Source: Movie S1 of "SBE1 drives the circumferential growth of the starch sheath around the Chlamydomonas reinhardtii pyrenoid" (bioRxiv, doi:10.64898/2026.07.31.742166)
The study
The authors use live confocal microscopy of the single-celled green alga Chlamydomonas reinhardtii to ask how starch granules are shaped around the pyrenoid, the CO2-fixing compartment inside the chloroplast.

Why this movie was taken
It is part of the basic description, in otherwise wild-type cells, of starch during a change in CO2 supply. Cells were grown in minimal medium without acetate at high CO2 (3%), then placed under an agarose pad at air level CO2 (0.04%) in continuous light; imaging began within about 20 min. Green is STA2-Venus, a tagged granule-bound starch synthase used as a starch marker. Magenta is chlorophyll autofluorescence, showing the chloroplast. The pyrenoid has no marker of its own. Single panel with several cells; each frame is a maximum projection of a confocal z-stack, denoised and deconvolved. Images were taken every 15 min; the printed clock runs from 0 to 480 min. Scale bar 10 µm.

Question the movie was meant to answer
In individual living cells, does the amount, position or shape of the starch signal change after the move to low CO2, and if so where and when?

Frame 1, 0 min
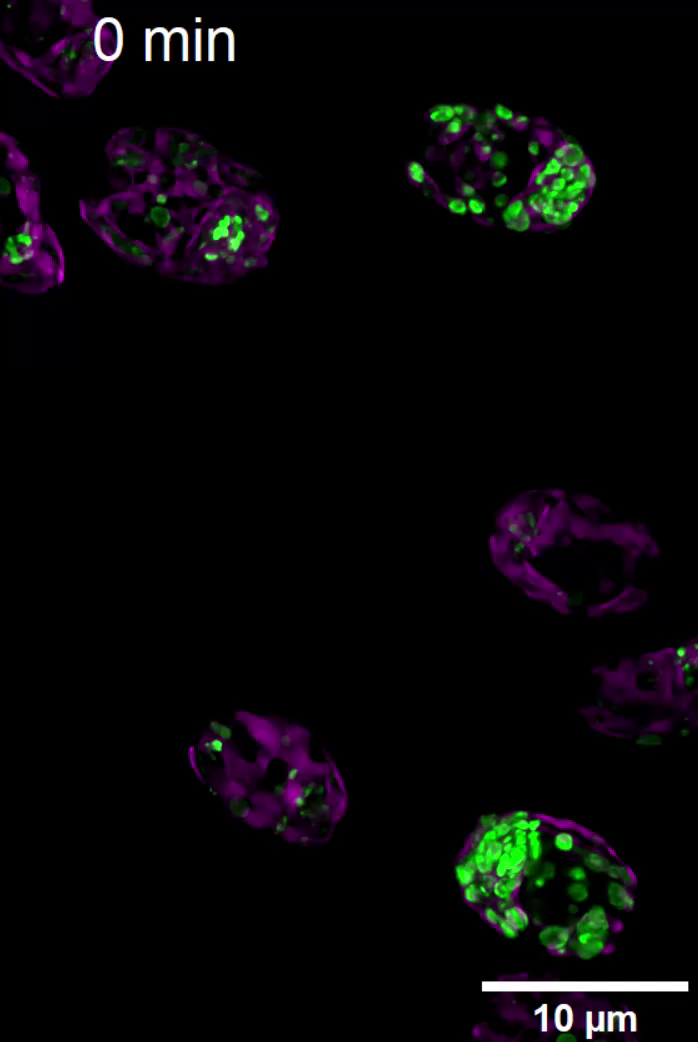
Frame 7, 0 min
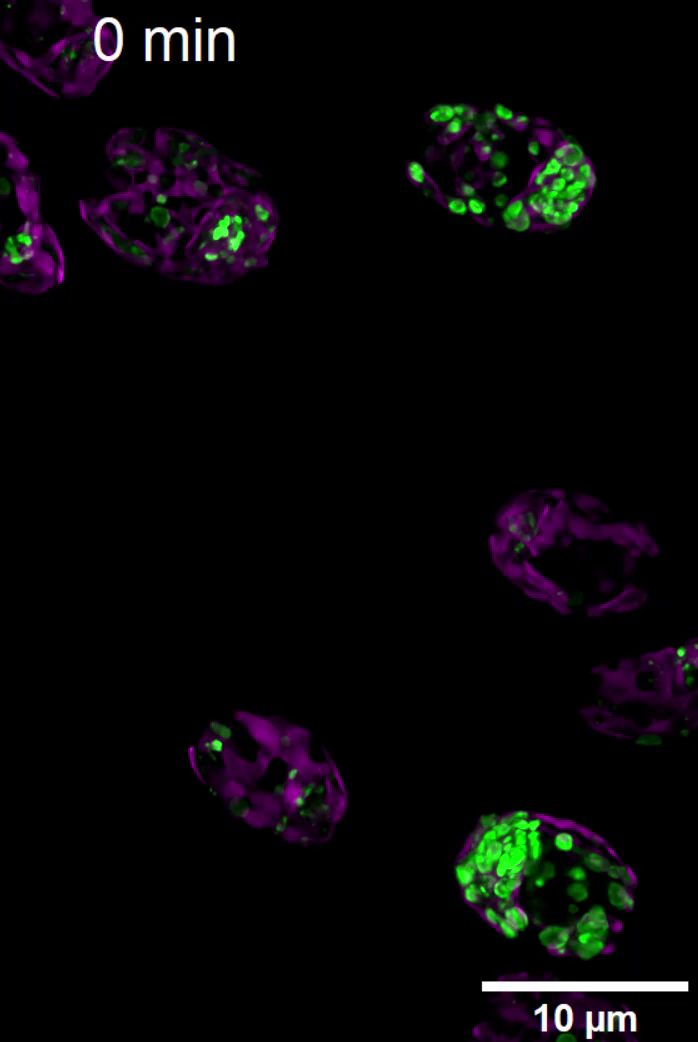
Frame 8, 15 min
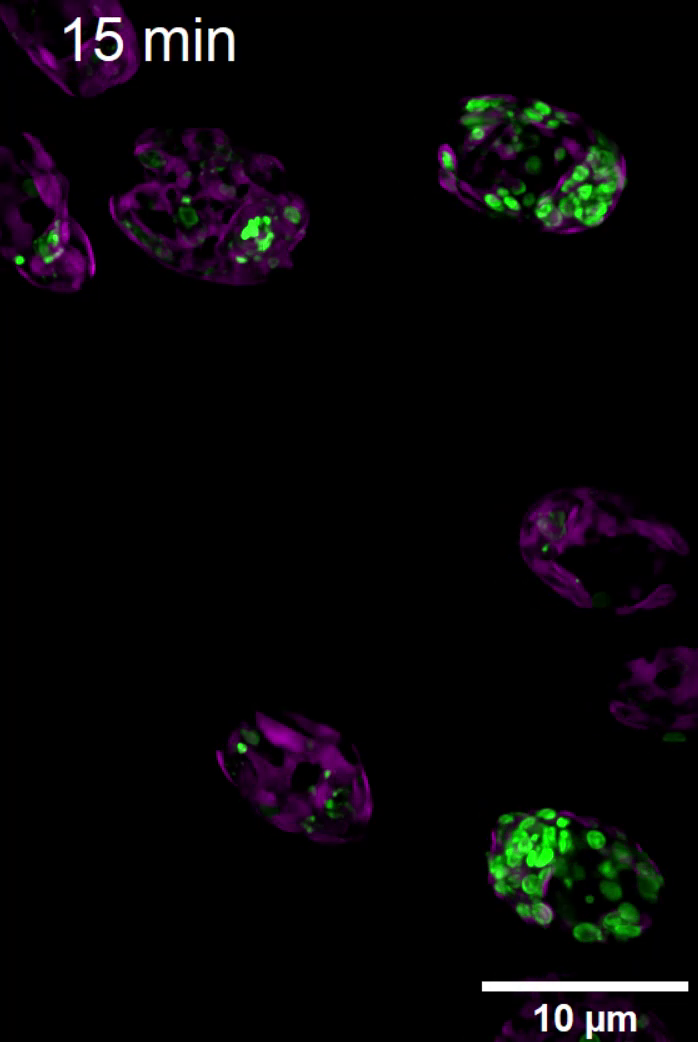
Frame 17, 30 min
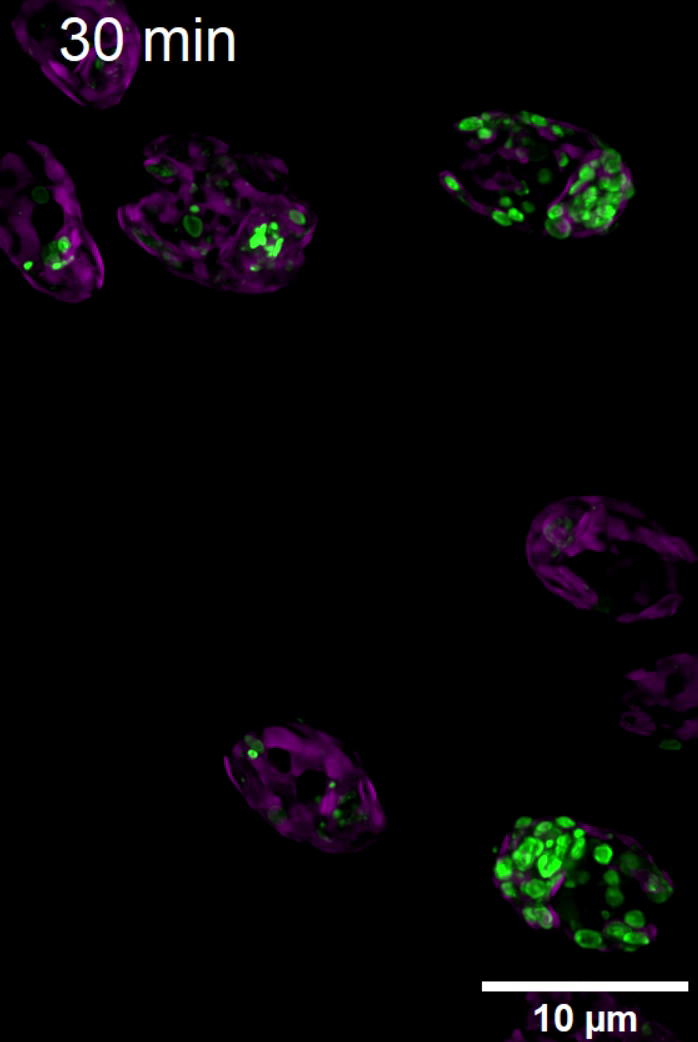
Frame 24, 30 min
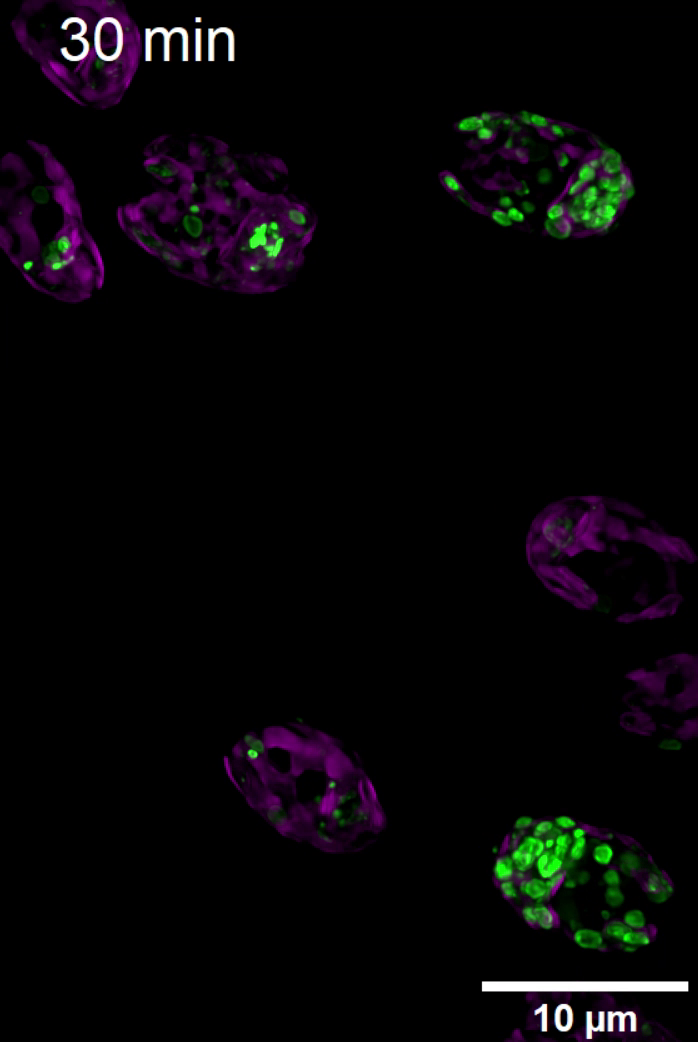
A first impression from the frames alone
Stromal starch signal falls before most pyrenoid sheath signal is built. Seen: scattered granules in the intermediate cell and specks in the lower starch-poor cell lose nearly half their STA2-Venus by 45 min. New material in the intermediate cell's basal cluster is first suspected at 75 min and closes into a shell at about 165-180 min. Compact rosettes stand out in the packed cells still later. Inference: cells may mobilise stromal starch first and build plates second, as two separately controlled steps, rather than exchange the two pools one for one. The start is blurred by up to 20 unrecorded minutes at low CO2.

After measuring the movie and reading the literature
Scattered starch often fades before the shell closes
After a drop in CO2, one starch-poor algal cell lost most of its scattered starch label before its new starch shell closed, but the changes overlapped, their order was not settled in other cells and movies, and independent control of the two starch pools was already proposed in 1988.

When Chlamydomonas moves from high to air-level CO2, starch scattered through the chloroplast disappears and a starch shell forms around the pyrenoid. The first reader noticed that in Movie S1 the scattered signal goes first, and suggested two separately controlled steps. The decisive tests (constant high CO2 at the same light dose, unsaturated 3D volumes with a Rubisco marker, a label-independent starch assay) cannot be run on these movies.

The timing in the one scorable S1 cell is largely as described. Its scattered STA2-Venus signal falls 60% by 45 min, half-time 36 min, and granule area shrinks. The lit pyrenoid area is flat to 45 min, rises from 60 min and plateaus at 165 min with 93% of former gaps lit. New material is visible at 45-60 min, earlier than stated, while the stroma is still emptying: the steps overlap. The lower starch-poor cell loses 54% of its green by 45 min. The two packed cells lose stromal signal more slowly (83-94 min) and rosettes emerge at about 180-285 min.

Bleaching is unlikely as the main cause, since granules shrink while summed pyrenoid signal holds to 225 min. But the first pyrenoid granules are saturated, so early thickening would be missed and the lag probably exaggerated.

Elsewhere the order is unsettled. In Movie S6 the stroma leads in 4 of 6 cells on every measure. In Movie S4, at constant air CO2 after darkness, it leads in 2 of 3, so the pattern is not specific to a CO2 drop. In wild-type Movie S7 stroma-first counts go from 1 of 6 to 5 of 7 as the pyrenoid threshold rises; my first reading of a reversal there is withdrawn.

The best reading is two overlapping, loosely coupled responses with a lag that varies between cells (about 0.55). Cells that start with more stromal signal lose half of it later (Spearman 0.79, n=7, and 0.83, n=6). Whether this sets the order is supported in S6 but not robust in S7. Separate control is inferred: a soluble intermediate pool or label redistribution would also give a lag.

The paper reports both changes as a recapitulation of known behaviour; Fig. 1 samples four times and does not plot order. Figs 3 and 4 follow pyrenoids only. A review already describes sheath formation starting within an hour and finishing in about five, with stromal starch degraded, and lists the 1988 Kuchitsu paper titled 'independent regulation of pyrenoid starch and stroma starch'. The central idea is known; only cell-to-cell variation in the lag might be new, and these projections cannot establish it.

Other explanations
1. Fixed sequence, stroma first and sheath second (the first reader's view), about 0.2. For: the intermediate cell; 4 of 6 S6 cells on every measure; 5 of 7 S7 cells at the highest threshold. Against: gap filling starts during stromal loss; 1 of 6 and 2 of 7 S7 cells at lower thresholds; S4 cell c1 (pyrenoid 43-67 min, stroma 176 min).

2. Carbon passes from stromal starch to the sheath with a delay set by a soluble pool, about 0.1. For: loss precedes or overlaps gain in many cells. Against: S6 cells a and k build shells from little initial starch, suggesting new carbon. Not excluded; signal is not mass.

3. Label effect: STA2 leaves eroding granules and binds growing ones, or early bleaching, about 0.15 as main cause. Against bleaching: granule area shrinks and summed pyrenoid signal holds to 225 min in the same cell; STA2-Venus pyrenoids gain signal over 4 h in S4. For a label or light contribution: saturation hides pyrenoid bleaching; the central-body region, which includes an adjacent granule, fell from 30 to 18 by 45 min and then stayed near that level; stromal specks also vanish in S4 at constant air CO2 after dark-to-light transfer, so the pattern is not specific to a CO2 step.

4. Measurement asymmetry: small granules drop below threshold early and saturated plates cannot show early gain. It contributes under any reading; the threshold dependence in S7 shows it matters.

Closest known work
Nearest opened paper: PMC10473226, a pyrenoid review. After high-to-low CO2 transfer pyrenoid starch accumulates within hours and stromal starch is degraded (citing Kuchitsu 1988); the sheath starts within one hour and is complete after about five (citing Kuchitsu 1988, Ramazanov 1994). Same: both changes and sheath timing. Differs: no single-cell lag in the passages read. Its reference list gives the title of Kuchitsu et al. 1988 as ending 'independent regulation of pyrenoid starch and stroma starch', which is the first reader's main inference; that paper was not opened.
Left as new: only single-cell timing and its variation between cells.

PMC13167743 (opened in part), SAGA1/SAGA2: STA2-Venus at 3 h and 21 h of low CO2, rings in wild type at 3 h, scattered puncta in the double mutant. Same marker and transfer; endpoints only.

PMC13484568 is the source preprint, read under its DOI. PMC8825250 and PMC6374437 appeared in searches only and were not opened.

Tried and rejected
My first reading, that S7 reverses the order in 5 of 7 cells, did not survive a threshold test and is withdrawn. First tracking of the intermediate cell jumped at 30-45 min and gave a false gap step; replaced by multi-frame alignment. Pyrenoid area in packed cells was rejected as a sheath measure because stromal granules fill the disc at the start. In S7, 6 of 13 cells gained under 20% in pyrenoid area and could not be scored. S6 cell a has almost no stromal signal (1.3 units) and a noisy trace. S5 cell d was mistracked. Slow stromal loss in S5 and S6 (medians 0.63 and 0.50 at 240 min, 0.11 in S7) was not pursued: the rescue line shows it too, so strain or imaging differences are not excluded.

